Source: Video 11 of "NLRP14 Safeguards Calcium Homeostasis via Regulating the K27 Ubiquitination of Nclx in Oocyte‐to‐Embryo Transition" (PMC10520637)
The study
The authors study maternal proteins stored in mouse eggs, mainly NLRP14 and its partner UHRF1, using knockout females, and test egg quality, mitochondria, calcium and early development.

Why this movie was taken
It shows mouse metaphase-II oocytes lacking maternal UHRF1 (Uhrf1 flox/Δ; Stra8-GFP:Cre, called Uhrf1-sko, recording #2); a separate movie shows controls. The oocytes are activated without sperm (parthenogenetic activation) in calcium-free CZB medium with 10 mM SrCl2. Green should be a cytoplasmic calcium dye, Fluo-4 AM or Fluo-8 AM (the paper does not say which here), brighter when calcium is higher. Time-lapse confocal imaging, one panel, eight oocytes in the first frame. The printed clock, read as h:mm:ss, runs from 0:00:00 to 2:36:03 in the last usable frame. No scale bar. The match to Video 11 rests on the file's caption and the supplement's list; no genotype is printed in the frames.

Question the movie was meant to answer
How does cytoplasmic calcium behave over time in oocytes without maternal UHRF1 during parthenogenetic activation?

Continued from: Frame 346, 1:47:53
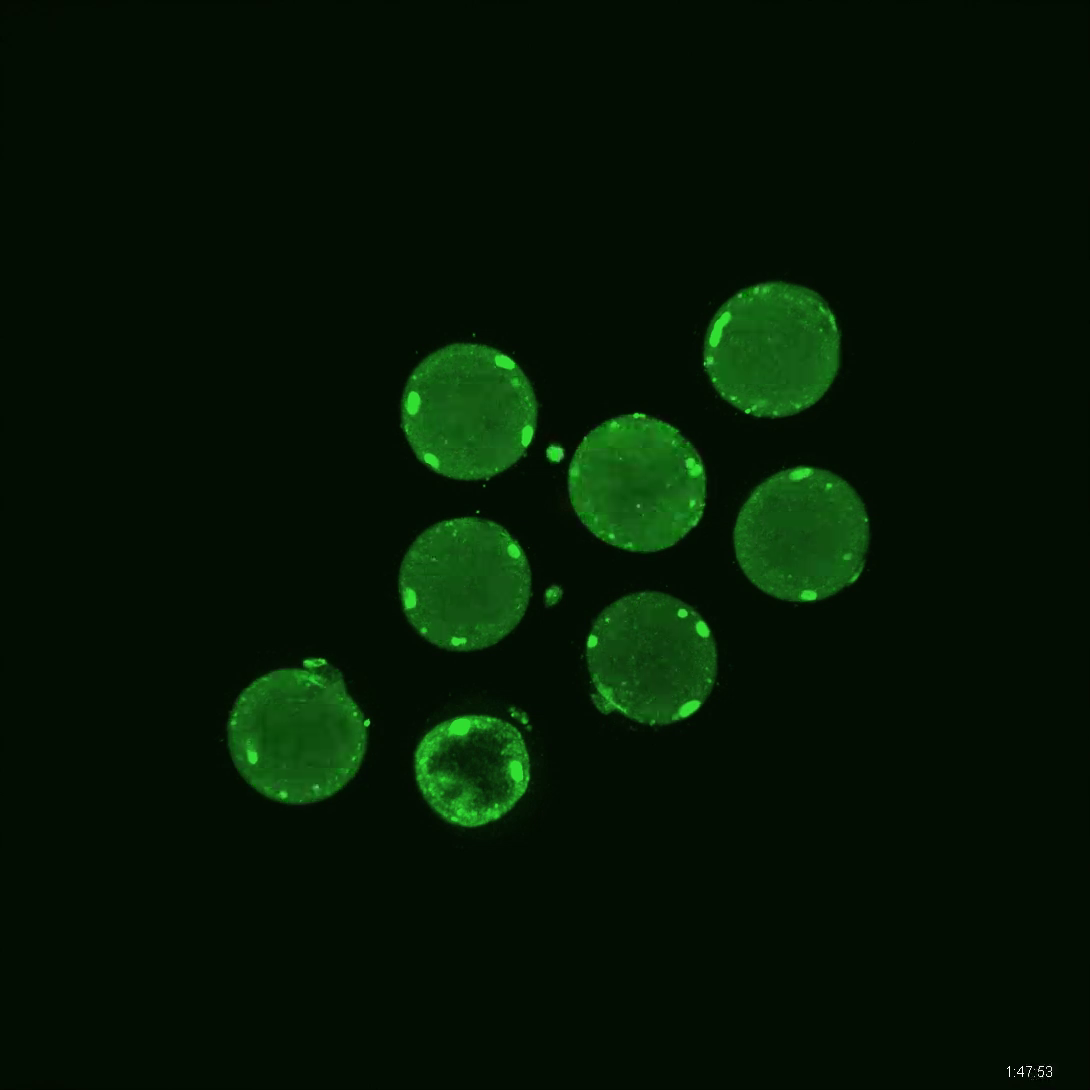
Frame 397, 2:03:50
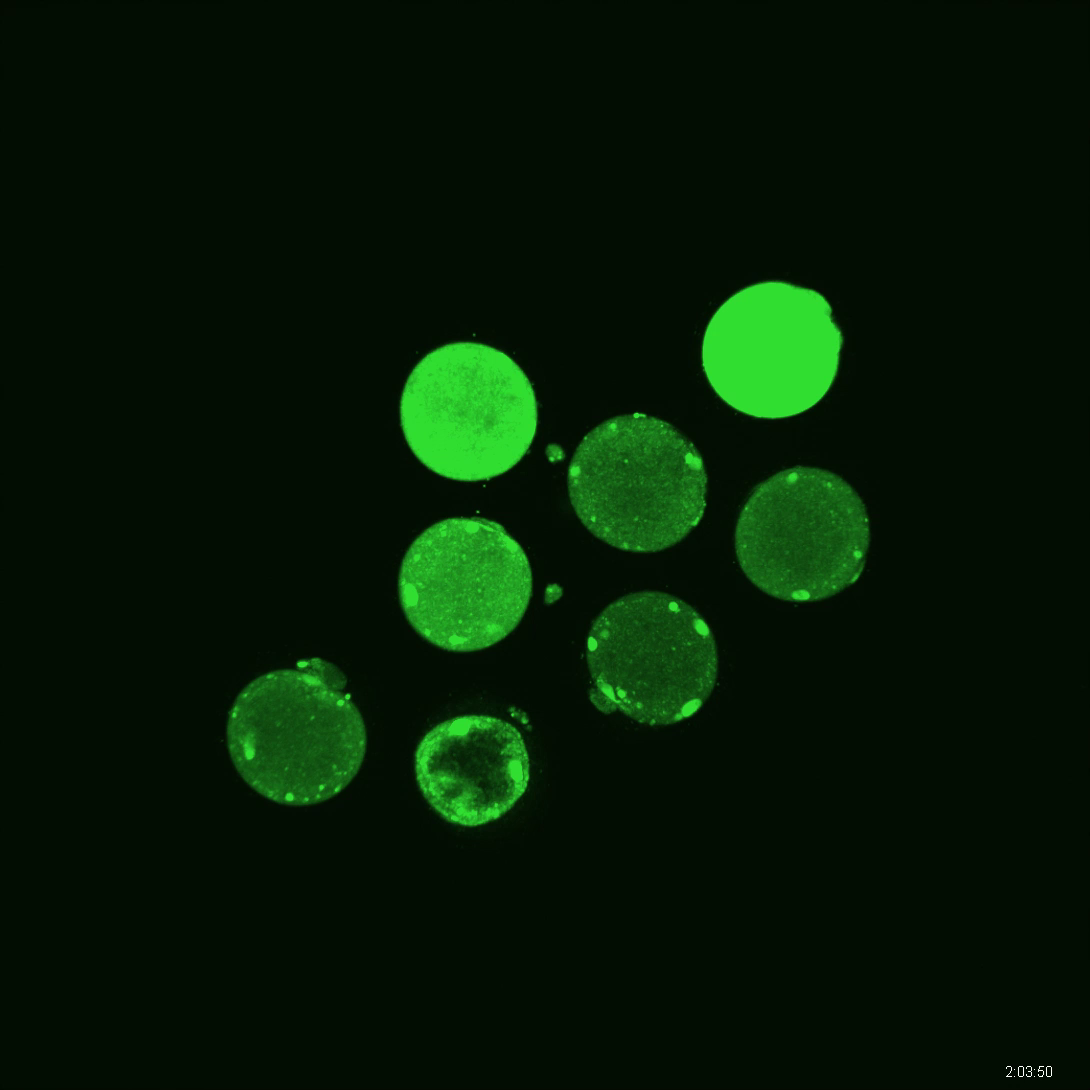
Six of the seven surviving eggs release calcium again in this interval, each on its own schedule, so pulsing without maternal UHRF1 continues past two hours. The rhythmic outlying egg fires at about 1:49 and 2:02:40. Its gaps have stretched from about ten minutes to twelve and then thirteen, perhaps because stores refill more slowly without external calcium. The central egg's modest pulses, at about 1:51 and 1:59, are slowing too, to eight minutes apart.

Clearance is brisk, with each pulse over in about three minutes. One clustered egg, saturated from 2:01:20, is still high but turning mottled at 2:03:50, as its signal just falls below saturation and pumps begin to overtake release; its overlap with the outlying egg's pulse looks like chance. The opposite outlying egg stays low throughout, the longest rest it has taken since its first pulse. Signal saturation prevents comparison of the strongest peaks.

The rhythmic egg now also bulges, with a notch in its dye-filled outline, and the central egg's neighbour shows a crescent-shaped fold at its cortex. Outgrowths about two hours after activation fit second polar body extrusion, which suggests meiotic exit, but fragmentation is not excluded.

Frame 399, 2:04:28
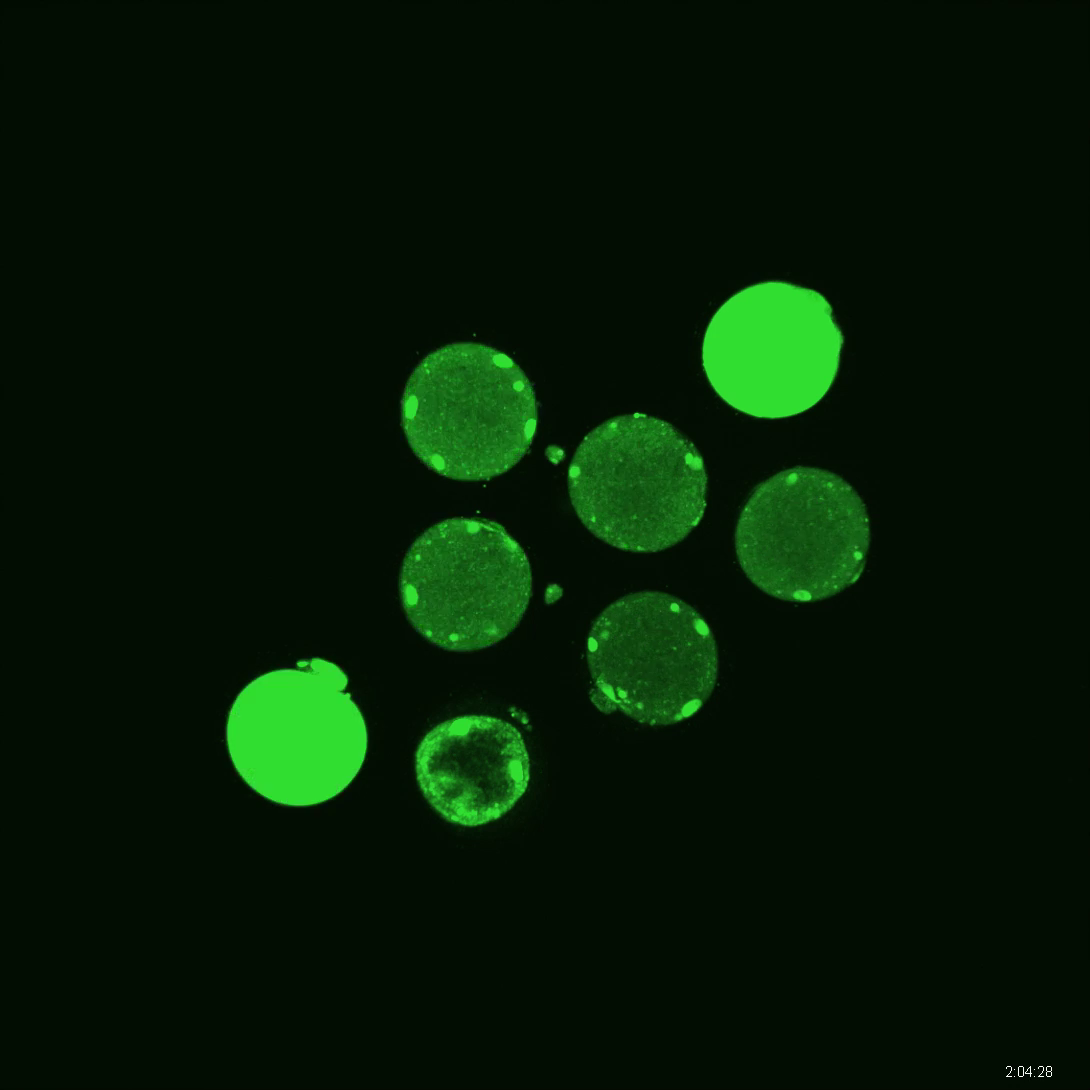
The opposite outlying egg ends its long quiet spell with a new calcium pulse. Its whole cytoplasm goes from near rest to saturation within 38 seconds, so its store was still charged and its IP3 receptors could still open together. Its last pulse began 21 minutes ago, the longest gap it has taken since it began refiring. Its cortical outgrowth brightens with it, so calcium or dye probably still passes through an open connection; a sealed-off polar body would need its own release.

The mottled clustered egg does the reverse, falling from near saturation to almost rest in the same 38 seconds. Mottling therefore marked the start of a steep shut-off: release probably stops abruptly, and SERCA and plasma membrane pumps clear what remains. Clearance this fast argues against badly failing pumps or ATP supply in this egg. Its moderately bright neighbour also shuts off steeply in the same interval, while the rhythmic egg stays saturated, so each egg still keeps its own timing.

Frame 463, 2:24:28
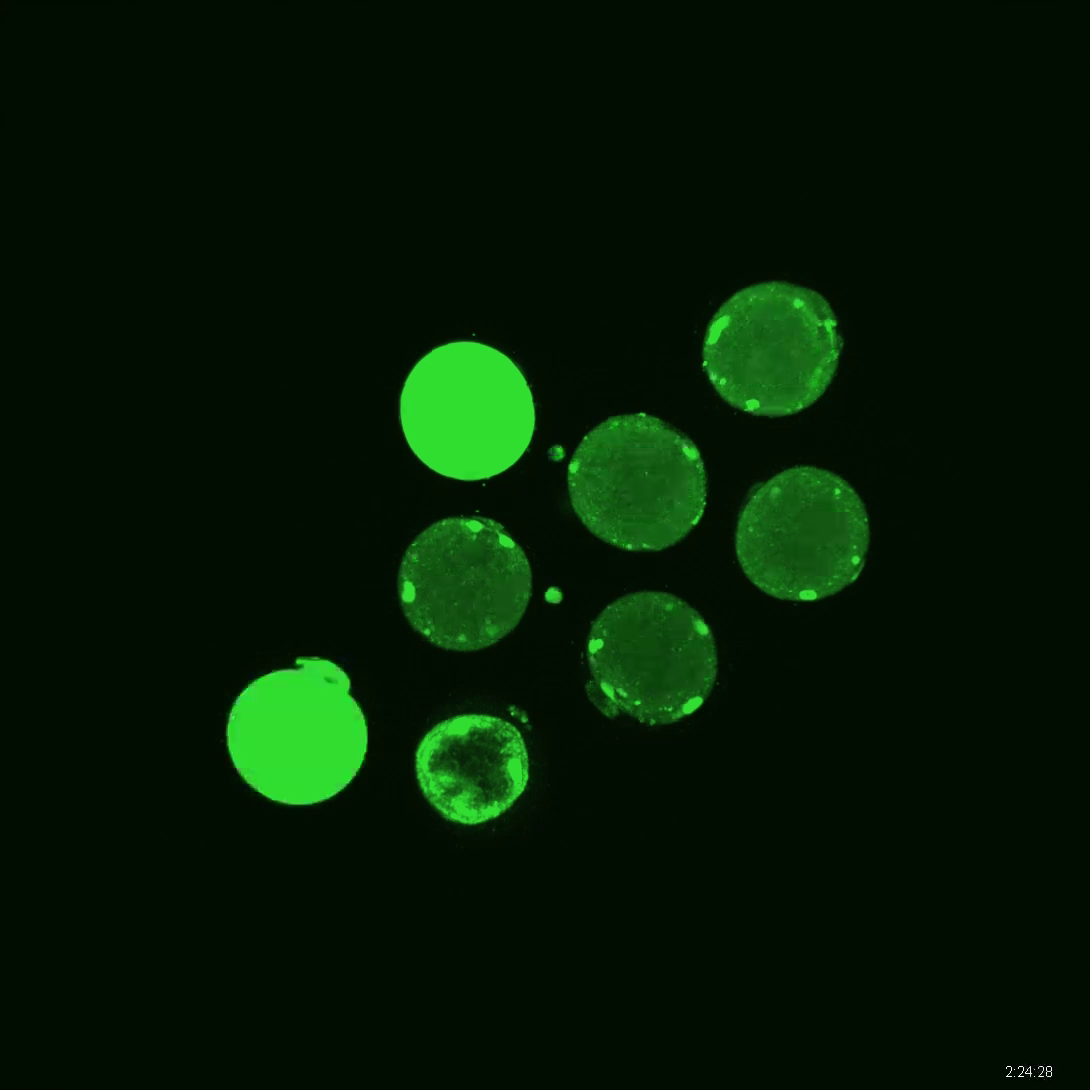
All seven surviving eggs pulse again in this interval, so their stores still recharge well past two hours without external calcium or maternal UHRF1. The opposite outlying egg saturates again at 2:23:51, nineteen to twenty minutes after its last pulse began and forty-one after the one before. Its long quiet spells are therefore a slow rhythm of its own, down from a pulse every eight minutes early on. The rhythmic egg, near rest by 2:07:54, fires again at about 2:17. Its fourteen-minute gap continues the lengthening, perhaps through slower refilling of the endoplasmic reticulum.

Two clustered eggs fire together at about 2:13:30 and clear by 2:17:54, but another fires at about 2:07 and the upper one at about 2:22, so this overlap is probably chance. The central egg makes moderate pulses at about 2:08 and 2:17:40, now more than nine minutes apart.

Outgrowths persist, and those on two eggs clearly brighten with their eggs' pulses, suggesting continued cytoplasmic connection, although independent release is possible. A fourth outgrowth, beside the clustered egg that fires at 2:07, stays partly dim while that egg saturates, so it may be closing off or may lie partly out of the optical plane. Polar body identity remains unproven.

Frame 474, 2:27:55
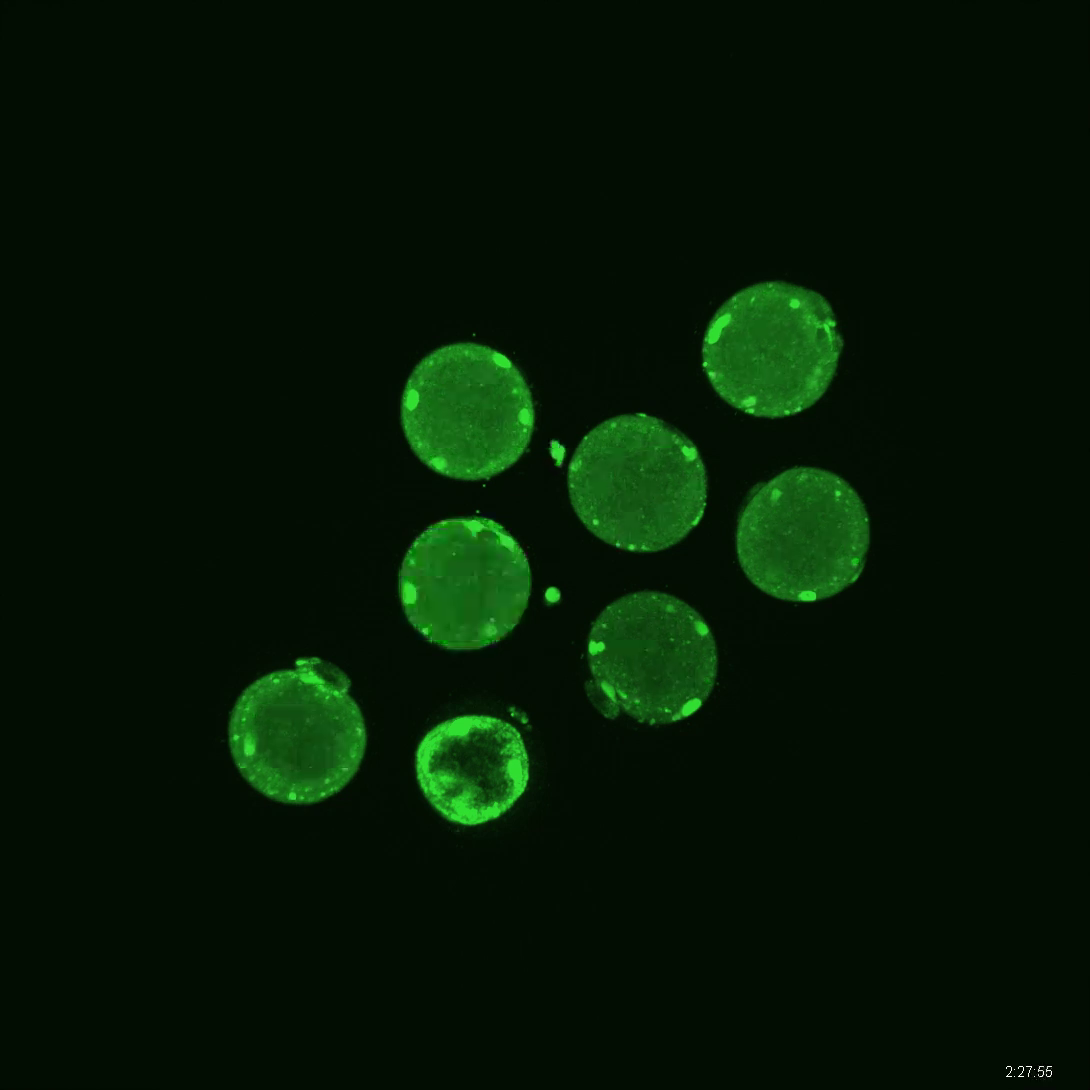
Three of the seven surviving eggs shut down calcium pulses here, and the shut-off is steeper than the fading before it. The saturated clustered egg turns slightly mottled at 2:25:43 and is near rest 38 seconds later, as the mottled egg did around 2:04. The opposite outlying egg falls from saturation to near rest in the same interval. Probably IP3-receptor release stops abruptly and SERCA and plasma membrane pumps clear the rest, although saturation hides any earlier decline. Such clearance shows no obvious pump failure this late.

The clustered egg between these two starts a smaller pulse, rising within 37 seconds without saturating. It dims gradually until 2:27:17, then drops close to rest by 2:27:55. A partly filled store could explain the modest peak.

The outlying egg's outgrowth dims with its egg, again suggesting a cytoplasmic connection. The other four survivors stay low, and the apparently lysed egg stays inert. All survivors are now near baseline, probably by coincidence.

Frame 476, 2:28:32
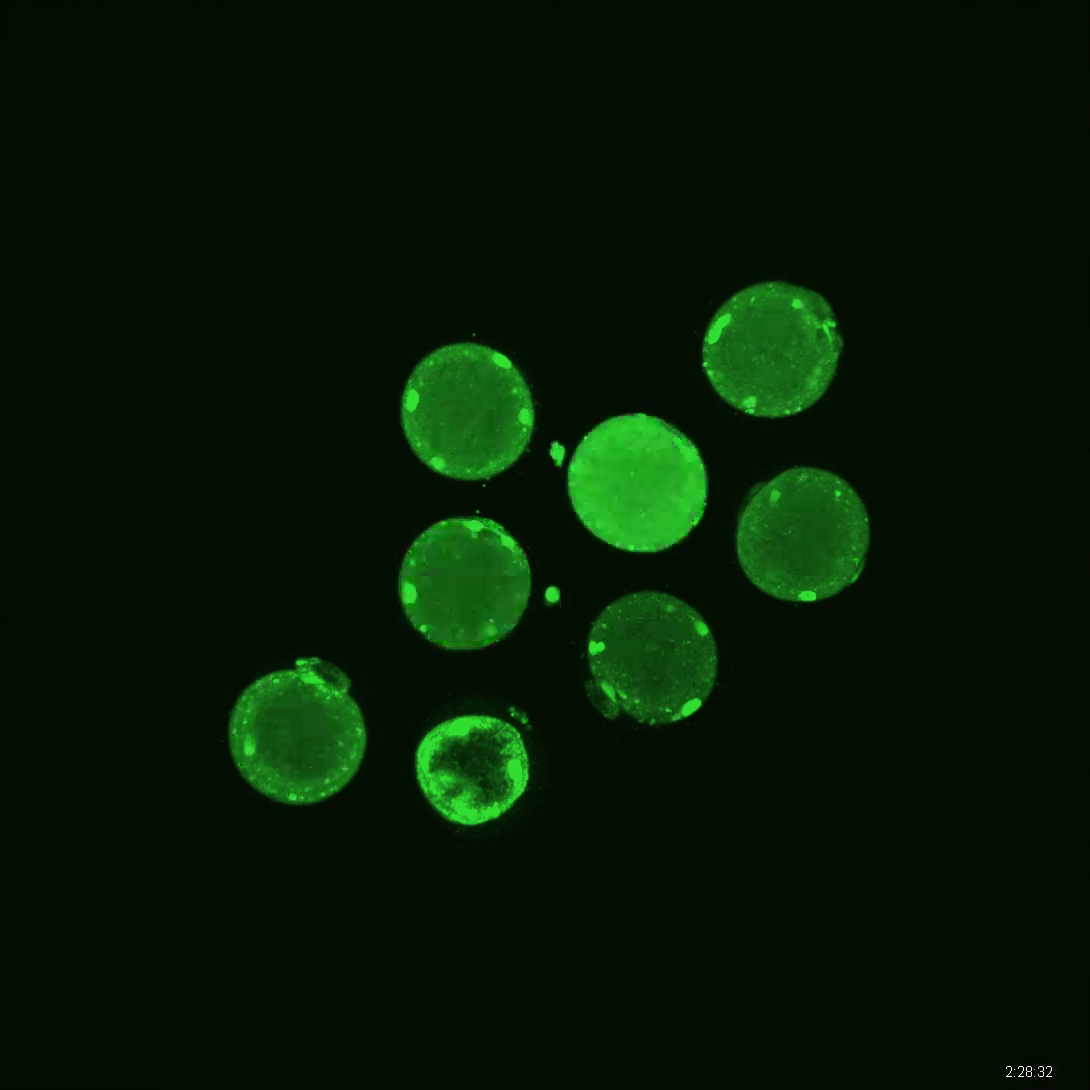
One clustered egg that was near rest 37 seconds earlier now releases calcium, ending the brief moment when all seven survivors were low. That shared quiet therefore was not a common stop, which supports the coincidence reading. The egg brightens evenly from cortex to centre, so the rise fits regenerative IP3-receptor opening. At two and a half hours, its endoplasmic reticulum still holds enough calcium, probably with strontium, to fire without external calcium or maternal UHRF1. Its cytoplasm nearly matches its cortical patches, so they almost vanish against it. Whether it has peaked cannot be told yet.

None of the other six survivors fires with it, including its nearest neighbours, again favouring independent pacemakers. The egg that made the smaller pulse dims a little further after its steep drop, perhaps a slow tail of SERCA and plasma membrane pumping. The remaining survivors stay near baseline, with only slight, flicker-sized dimming, and the apparently lysed egg stays inert.

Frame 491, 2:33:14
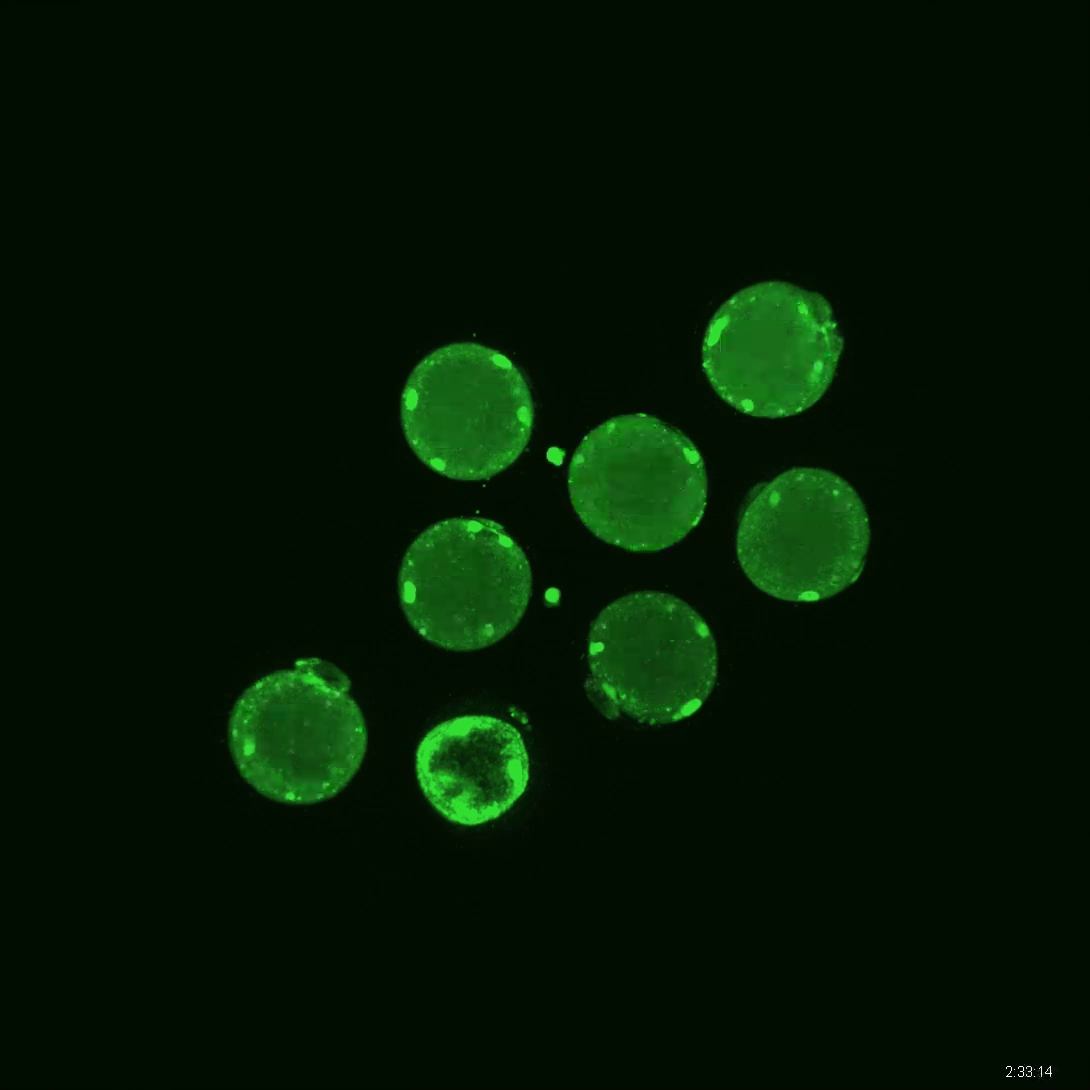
The clustered egg that had just fired ends its pulse in two steps. Its cytoplasm stays bright to 2:29:29, has dimmed a little by 2:30:06, falls steeply by 2:30:44 and then fades slowly, ending only slightly above its neighbours. Release through IP3 receptors probably shuts off abruptly while SERCA and plasma membrane pumps work down the remaining calcium and strontium. A pulse of roughly two minutes, cleared this quickly, again shows no obvious pump failure without maternal UHRF1.

The rhythmic outlying egg drifts upward across its whole cytoplasm, fairly clearly from 2:30:44 to 2:33:14. About sixteen minutes after its last pulse began, this fits a run-up to its next pulse, with its store refilling and receptors sensitising, though it has not fired and the drift could stall.

The other survivors stay near baseline. Fine grain appears in all eggs together around 2:30, so it comes from imaging rather than from calcium.

